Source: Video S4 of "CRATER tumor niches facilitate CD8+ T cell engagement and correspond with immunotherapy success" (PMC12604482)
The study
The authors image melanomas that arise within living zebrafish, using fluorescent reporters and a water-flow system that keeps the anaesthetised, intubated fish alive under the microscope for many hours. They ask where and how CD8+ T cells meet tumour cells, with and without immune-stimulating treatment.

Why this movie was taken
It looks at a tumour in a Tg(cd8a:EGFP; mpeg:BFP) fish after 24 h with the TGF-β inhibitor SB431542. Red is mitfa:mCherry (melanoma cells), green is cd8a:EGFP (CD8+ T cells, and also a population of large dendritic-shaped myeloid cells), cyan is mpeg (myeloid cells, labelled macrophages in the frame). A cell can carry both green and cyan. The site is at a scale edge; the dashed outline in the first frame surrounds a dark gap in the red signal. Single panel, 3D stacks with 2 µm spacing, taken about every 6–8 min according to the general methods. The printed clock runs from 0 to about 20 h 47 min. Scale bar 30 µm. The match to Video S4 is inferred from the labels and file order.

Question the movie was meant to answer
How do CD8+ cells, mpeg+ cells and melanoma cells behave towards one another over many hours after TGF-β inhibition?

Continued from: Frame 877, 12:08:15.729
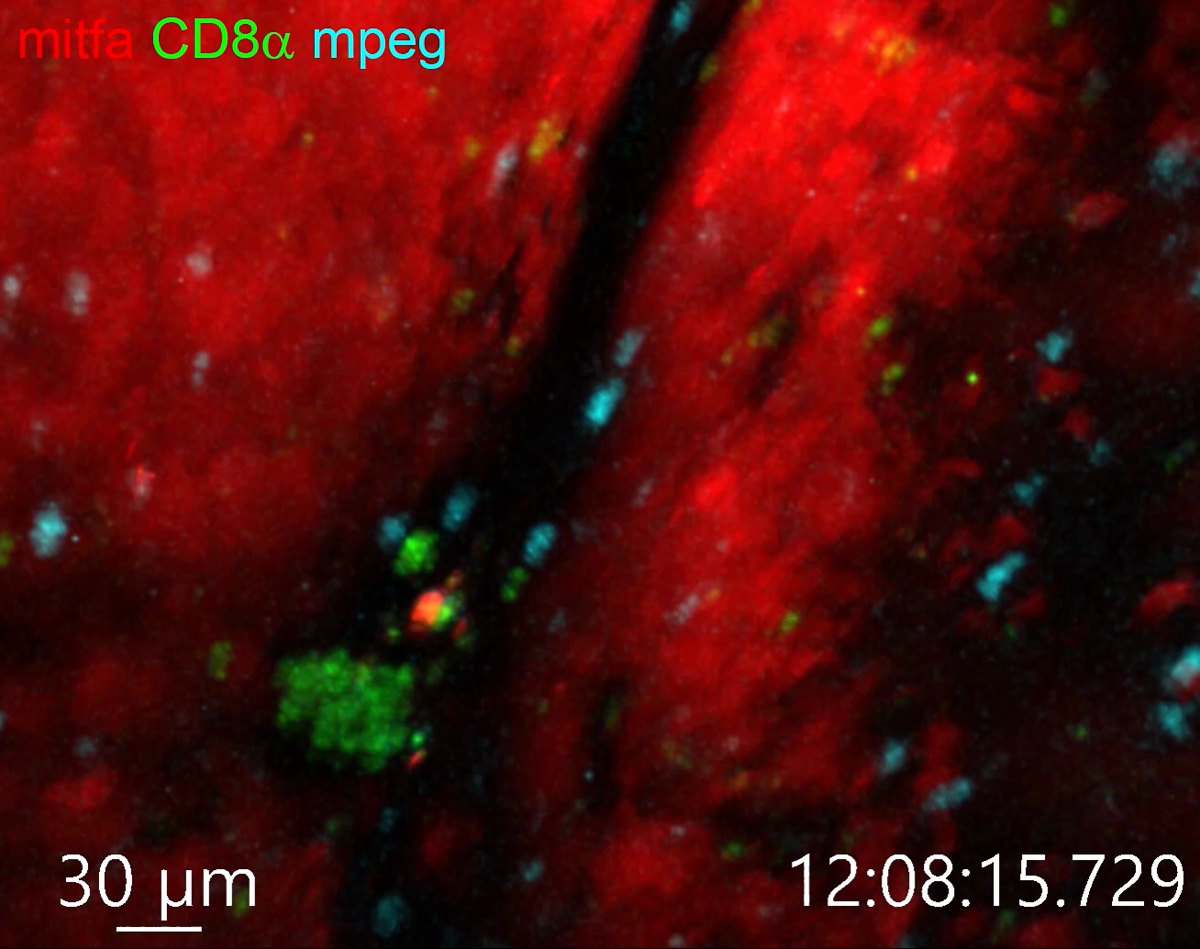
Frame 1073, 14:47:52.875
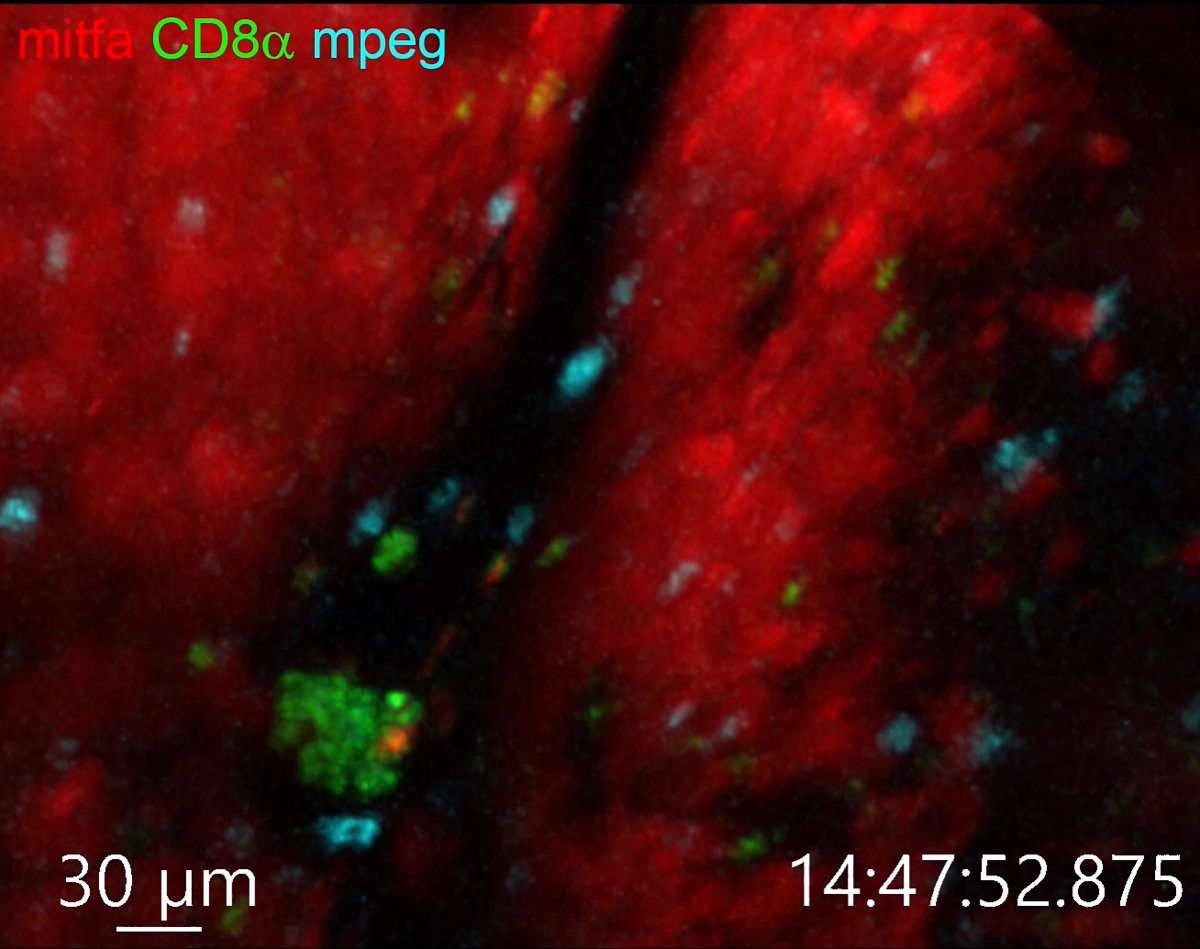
The main melanoma body, which held its place for most of the movie, now leaves the cluster and ends against or inside the CD8+ DC. It drifts slowly from about 12:18, closing from roughly 15 to 2 µm of the DC by 13:38, with a thin mitfa+ tip pointing ahead of it. It then covers about 20 µm in the next 10 min to lie on the DC's flank at 13:48. There it slows, and by 14:47 it lies smaller and dimmer within the DC's outline. A small CD8+ cell, probably the one touching it earlier, follows closely and ends beside it on the DC.

This is much stronger evidence for capture than the fragment at 12:08, which was gone from the DC's lower side by 12:18. The DC barely moves, so it did not crawl to its target; the body may have moved itself, been pushed or carried by the CD8+ cell, or been drawn in by a dim DC process. Engulfment fits, but overlap in depth remains possible, and whether the body is alive is unknown.

Thin mitfa+ fragments remain along its path. An mpeg+ cell appears just below the DC by 14:37, without visible uptake, while the tumour-margin CD8+ pair stays resident.

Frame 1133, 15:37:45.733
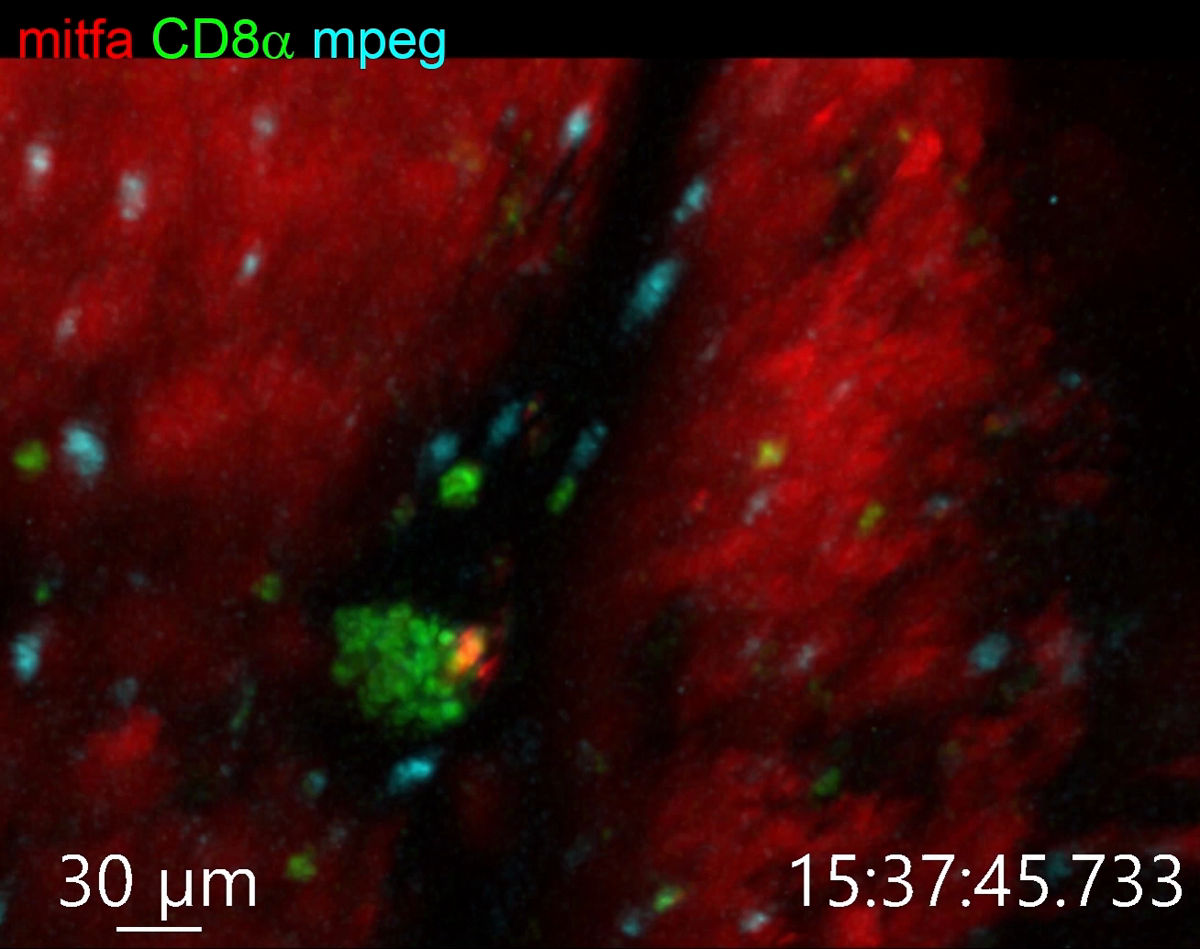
The CD8+ DC keeps hold of the melanoma body, or at least stays against it, but shows no sign of digesting it. The mitfa+ signal remains on the DC's flank for all 50 min. It is weakest near 14:57, but by 15:37 it is larger and brighter, about 5 µm nearer the DC's rim, with a thin mitfa+ piece just outside. The dimming at 14:47 was therefore probably depth or shape, not breakdown, and surface attachment now fits at least as well as full engulfment. The small CD8+ cell beside it dims at 15:07 and 15:17, but a round CD8+ spot is distinct there again by 15:27, so the T cell probably stays with both partners. The mpeg+ cell below the DC stays without uptake.

A CD8+ cell, probably the one at the cleft edge, enters dense tumour: stretched out at 15:07, it covers about 20 µm by 15:17, then stays and becomes compact, as a T cell arresting on a target might.

The tumour-margin CD8+ pair fades by 15:37, but neighbouring cells dim too, so this is probably a depth shift as the whole field slides about 40 µm, not departure.

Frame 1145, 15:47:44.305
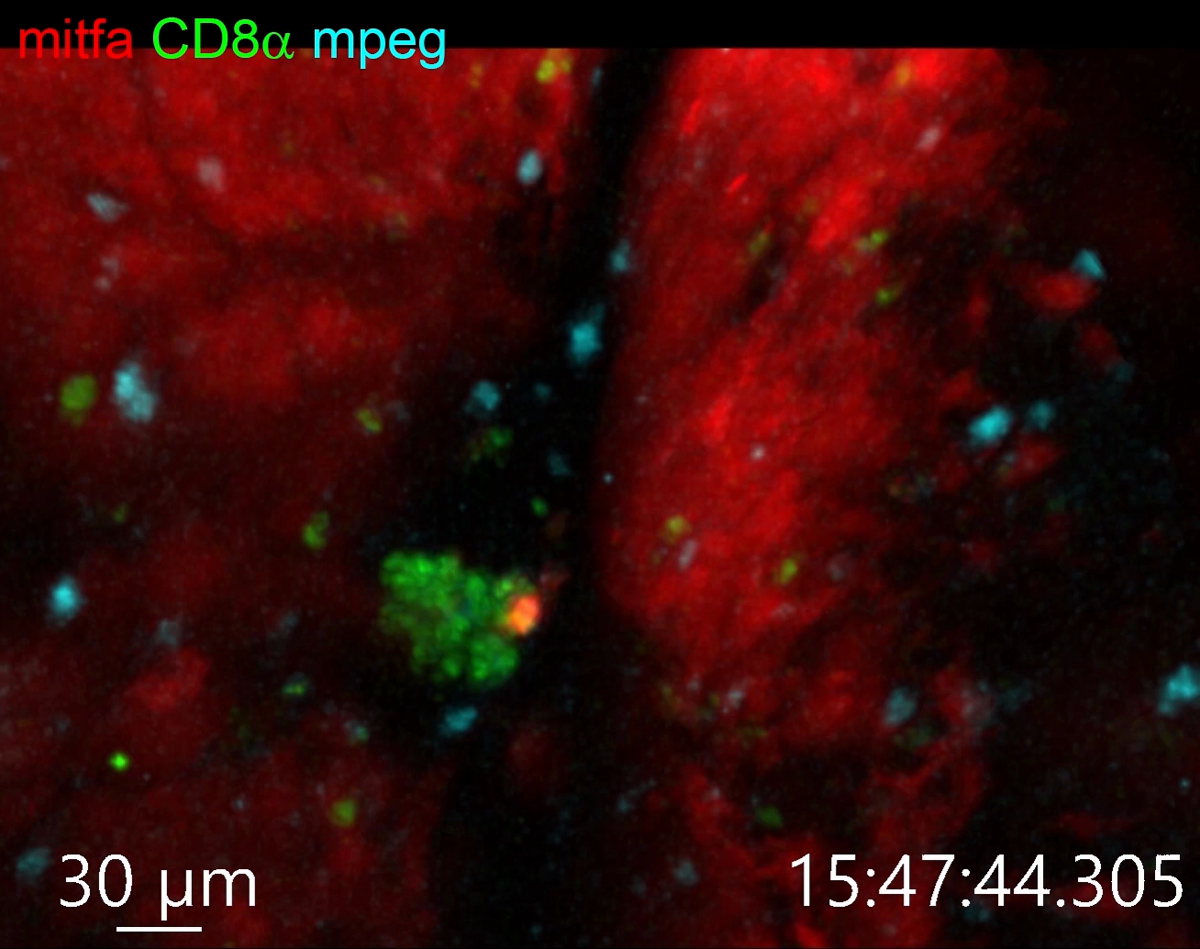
The tissue itself moves here more than the immune cells do. The DC, its melanoma body, the mpeg+ cell below it and nearby tumour cells shift about 25 µm together, continuing the shared slide of the previous 20 min. The dense tumour across the cleft instead jumps about 35 µm back, carrying its CD8+ and mpeg+ cells almost to where they lay at 15:17. A sudden return of the whole fish or stage, caught partway through a stack so that only some depths show it, explains this better than scales sliding past each other. None of it is migration.

The mitfa+ body keeps its place at the DC's rim through this displacement and is now rounder, with the thin piece outside it much fainter. That fits attachment or partial uptake, but neighbours that are not touching the DC also moved with it, so it is not proof.

The CD8+ cell that had apparently stopped in dense tumour roughly keeps its place among its neighbours, so it stays arrested. The bright CD8+ cell above the DC dims and looks irregular; a change of depth is likelier than death. Faint CD8+ cells at the outer tumour margin become clearer, again fitting a depth shift.

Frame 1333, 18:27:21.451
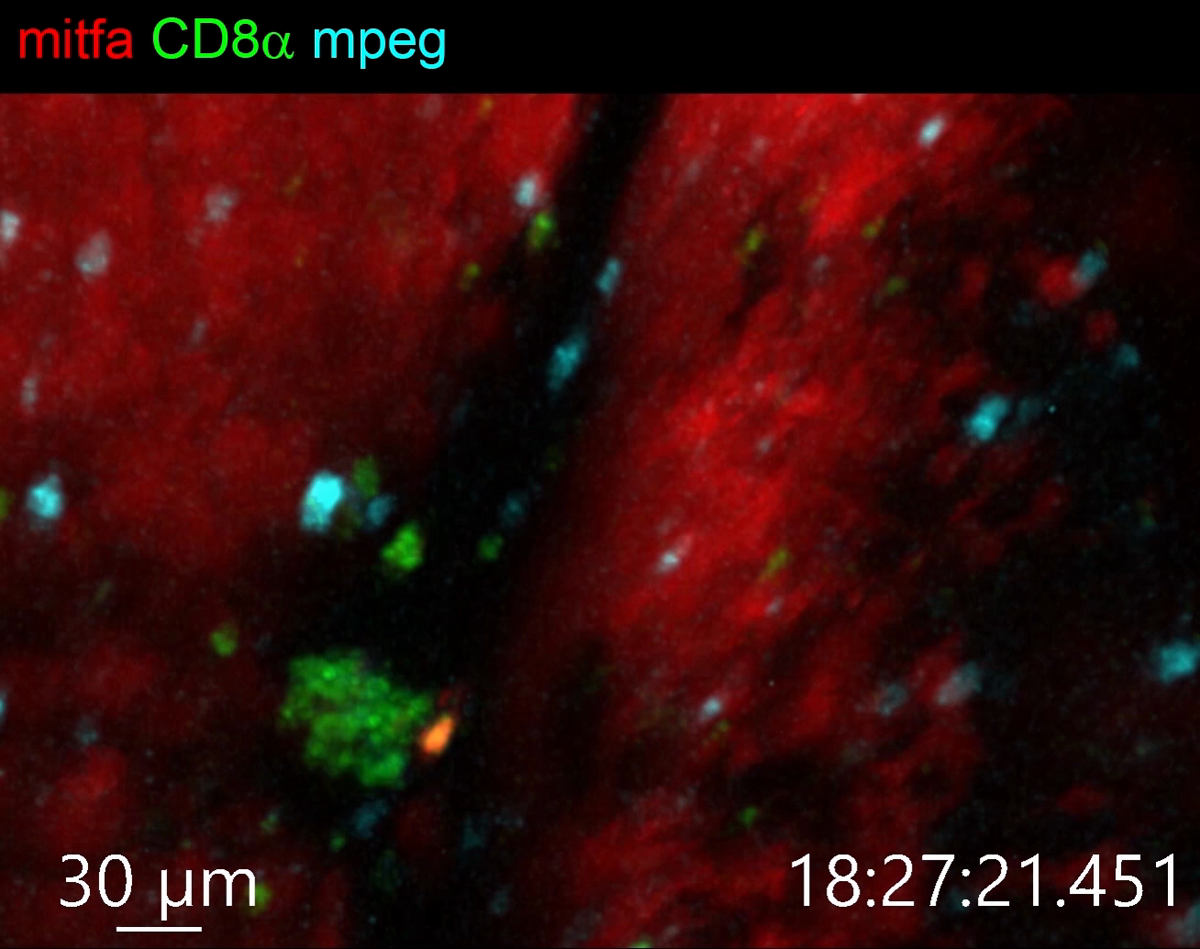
The CD8+ DC and melanoma body remain together, but the body now looks attached to the DC's rim rather than engulfed. The DC side slides back about 45 µm by 16:17, undoing its earlier displacement, and then stays put for two hours. From about 17:00 the mitfa+ body sits largely beyond the DC's outline, elongated but still bright, so full ingestion or digestion is unlikely. CD8 signal overlaps it even there, although equally bright mitfa+ cells in dense tumour carry none. This could mean a DC process, a small CD8+ cell pressed against it, or overlap in depth. The mpeg+ cell below fades without visible uptake.

The CD8+ cell above the DC regains a bright, rounded form, so its earlier dimming was not death. A brighter mpeg+ cell, about 14 µm across, and a CD8+ cell lying against it come into view nearby by 15:57, probably from another depth, and stay paired. The CD8+ cell in dense tumour is no longer clear by 16:17, so it left, or went out of depth, after about an hour.

One CD8+ cell does migrate: it travels down the upper cleft, moving about 25 µm relative to an mpeg+ cell between 17:37 and 18:27, and from about 18:07 stops against that cell.

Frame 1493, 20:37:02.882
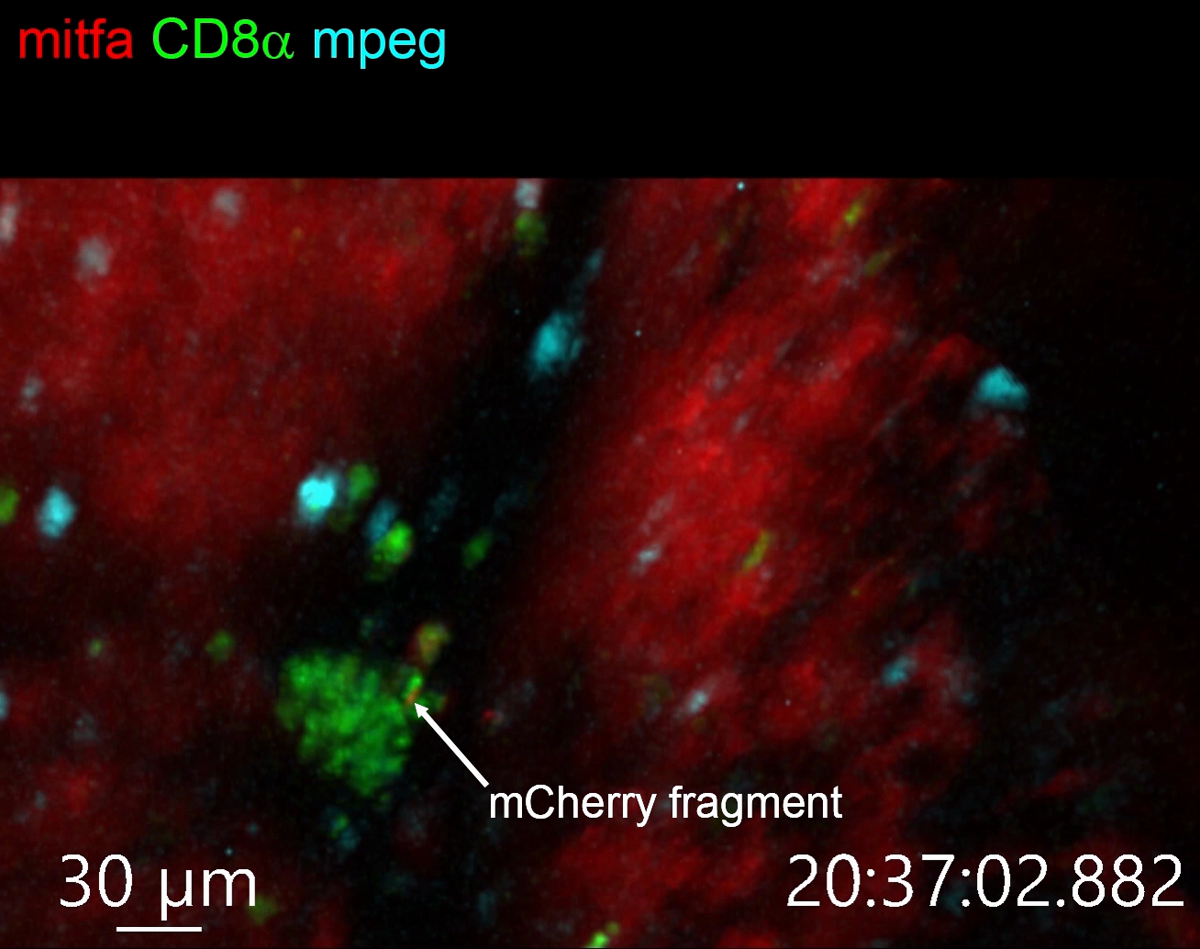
The CD8+ DC ends up with only a small piece of the melanoma body, which comes apart at its rim. The mitfa+ body stays attached, looks smaller by 19:37, then slides 15 to 20 µm along the rim by 19:57. It is compact and bright again at 20:17 and 20:27, with a thin strand beyond it and a short stalk of CD8 and mitfa signal joining it to the DC. Within the next 10 min it is gone. A piece a few µm long, the authors' "mCherry fragment", lies against CD8 signal at the DC's edge. A mixed CD8/mitfa body about 13 µm across sits nearly 20 µm from that piece, close to where the strand was, with less than half of the lost body's mitfa signal.

A CD8+ cell may have pulled or carried part of the body off while the DC kept a bite, or the body may have died and fragmented, or sunk out of depth. The abruptness recalls the compact CD8/mitfa body lost near 1:20. Internalisation is still not shown.

The CD8+ cell in the upper cleft stays beside its mpeg+ neighbour for two hours, so that contact is durable. The mpeg+ cells near the DC still show no clear uptake.

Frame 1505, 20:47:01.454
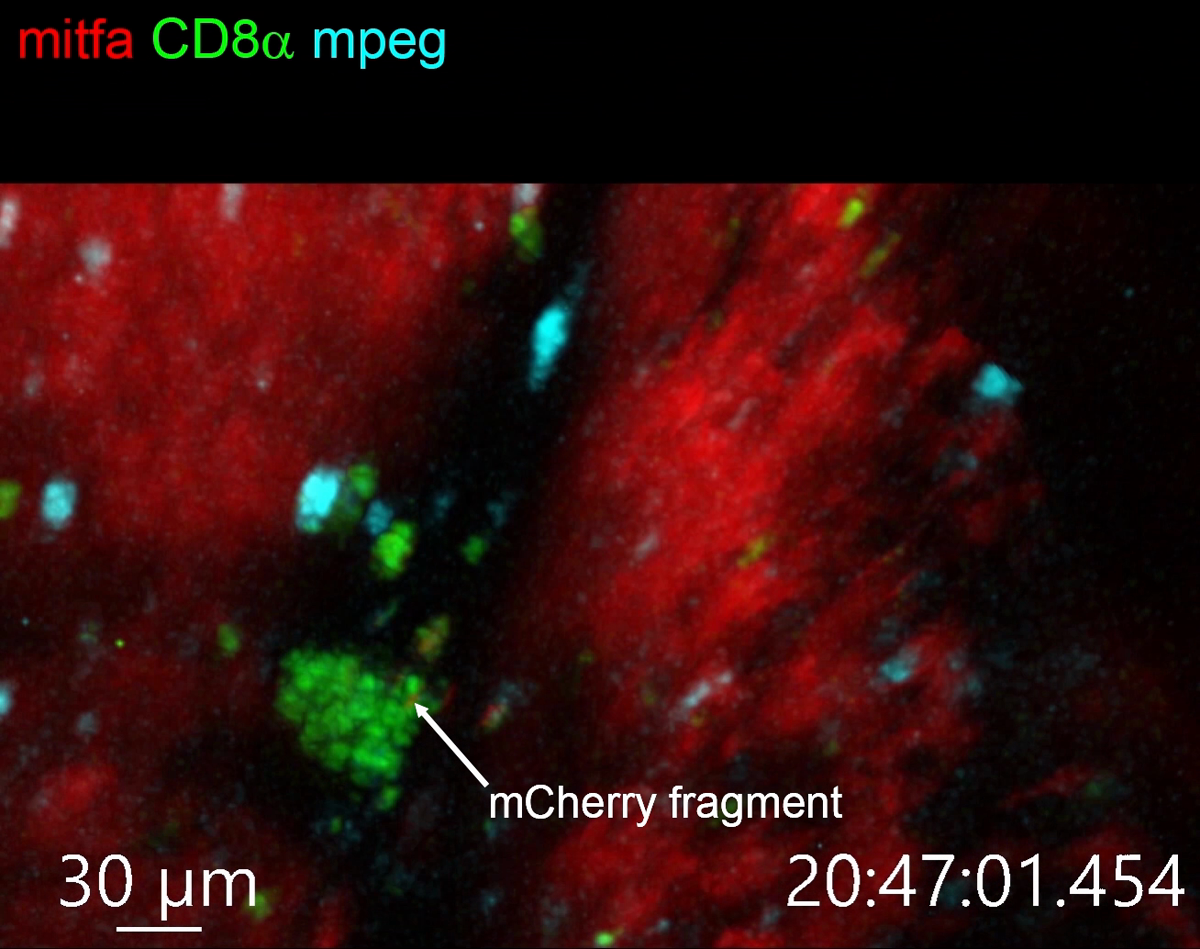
The CD8+ DC ends the movie still in place, with only a trace of mitfa+ material at its rim. The small fragment is fainter and harder to separate from the CD8 signal, although the tumour as a whole looks about a quarter brighter in this frame, and a thin mitfa+ strand lies just outside. Uptake, fading or a slight depth change could each explain this, so internalisation stays unproven. The mixed CD8/mitfa body holds its position about 20 µm away and has not rejoined the DC.

About 25 to 30 µm beyond the DC, mpeg and mitfa signals now overlap along a body roughly 15 µm long. This is a candidate for myeloid uptake of debris, but the pair was already faintly there and may only be clearer in the brighter frame. The mpeg+ cell in the cleft draws out into a spindle along the cleft without travelling, while CD8+ cells beside other mpeg+ cells stay put.

Over 20 h, immune contacts proved long-lived but local, and the bulk tumour persists. Without an untreated comparison here, none of this can be credited to TGF-β inhibition.

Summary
CD8+ T cells survey tissue and can kill cells whose antigen they recognise, while myeloid cells clear debris and can present antigen. Here, small CD8+ cells gather in a melanoma-poor pocket at the scale edge. From 0:00 they overlap or touch rounded mitfa+ bodies. A compact CD8/mitfa body is lost near 1:20, partners are exchanged and smaller bodies disappear, but the main body holds its place for about 13 h. A large CD8+ body, labelled a DC by the authors, appears complete between 5:29 and 5:39 and stays almost in place. Between 8:28 and 9:18 a small CD8+ cell travels from the cluster to the DC's flank, where it stays until 10:38. Mitfa+ fragments reach the DC's edge from about 11:00. Between 13:38 and 13:48 the main melanoma body moves some 20 µm onto the DC's flank, with a small CD8+ cell following. It stays at the rim, largely outside the DC's outline from about 17:00, and is still bright at 20:27. By 20:37 it has gone, leaving a fragment at the rim and a mixed CD8/mitfa body nearby. Mpeg+ cells reshape and sometimes travel, without clear uptake. Shared slides of the whole field, as before 9:28 and near 15:47, explain much of the apparent movement.

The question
Partly answered. CD8+ cells stay with melanoma cells for hours (0:00 to 12:08), exchanging contacts without evident killing of the main body. That does not make the contacts inert: in mouse melanoma most single T-cell contacts do not kill, and damage adds up over several (PMC8410835). A CD8+ cell moves from the melanoma cluster to the CD8+ DC (8:28 to 9:18). The DC then contacts tumour fragments, holds the main body and finally keeps a trace of it (about 11:00 to 20:47), which fits sampling. Internalisation is not shown, because overlap in depth and surface attachment remain possible. Mpeg+ cells mostly stay near CD8+ cells and debris; the mpeg/mitfa overlap at 20:47 is their best candidate for uptake. The movie cannot show antigen recognition or T-cell priming. With no untreated fish and no view before treatment, it cannot attribute any of this to TGF-β inhibition.

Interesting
1. The CD8+ DC is compact, made of lobes a few µm wide, has little mpeg signal, and arrives complete within 10 min as mitfa signal at its site drops by three quarters (5:39). It could be a tight cluster of CD8+ lymphocytes, or a body lying over the tumour and shading it, rather than a cell within it. I am unsure. Side views of the stacks, nuclear labelling, and T-cell (lck) and DC reporters would decide.

2. A small CD8+ cell goes from melanoma cluster to DC first, a CD8/mitfa strand reaches toward the DC at 10:58, and the main melanoma body follows at 13:48 with a CD8+ cell close behind. T cells may detach, carry or push tumour material toward a DC. The transfer is fairly certain; its cause is a guess. Faster imaging with membrane and caspase reporters, with and without CD8+ cells, would test it.

3. The outer tumour margin, largely continuous at 0:00, loses about three quarters of its mitfa signal by 7:58, leaving isolated mitfa+ islands and mpeg+ cells, while the dense tumour beside it loses about a third. The fall is gradual from the first frames. This could be local tumour loss, but tilt, drift or bleaching could produce it, and the dense tumour is partly saturated at the start. Confidence is low. Depth-corrected volumes with a stable tissue marker and a death reporter, in treated and untreated fish, would separate these.

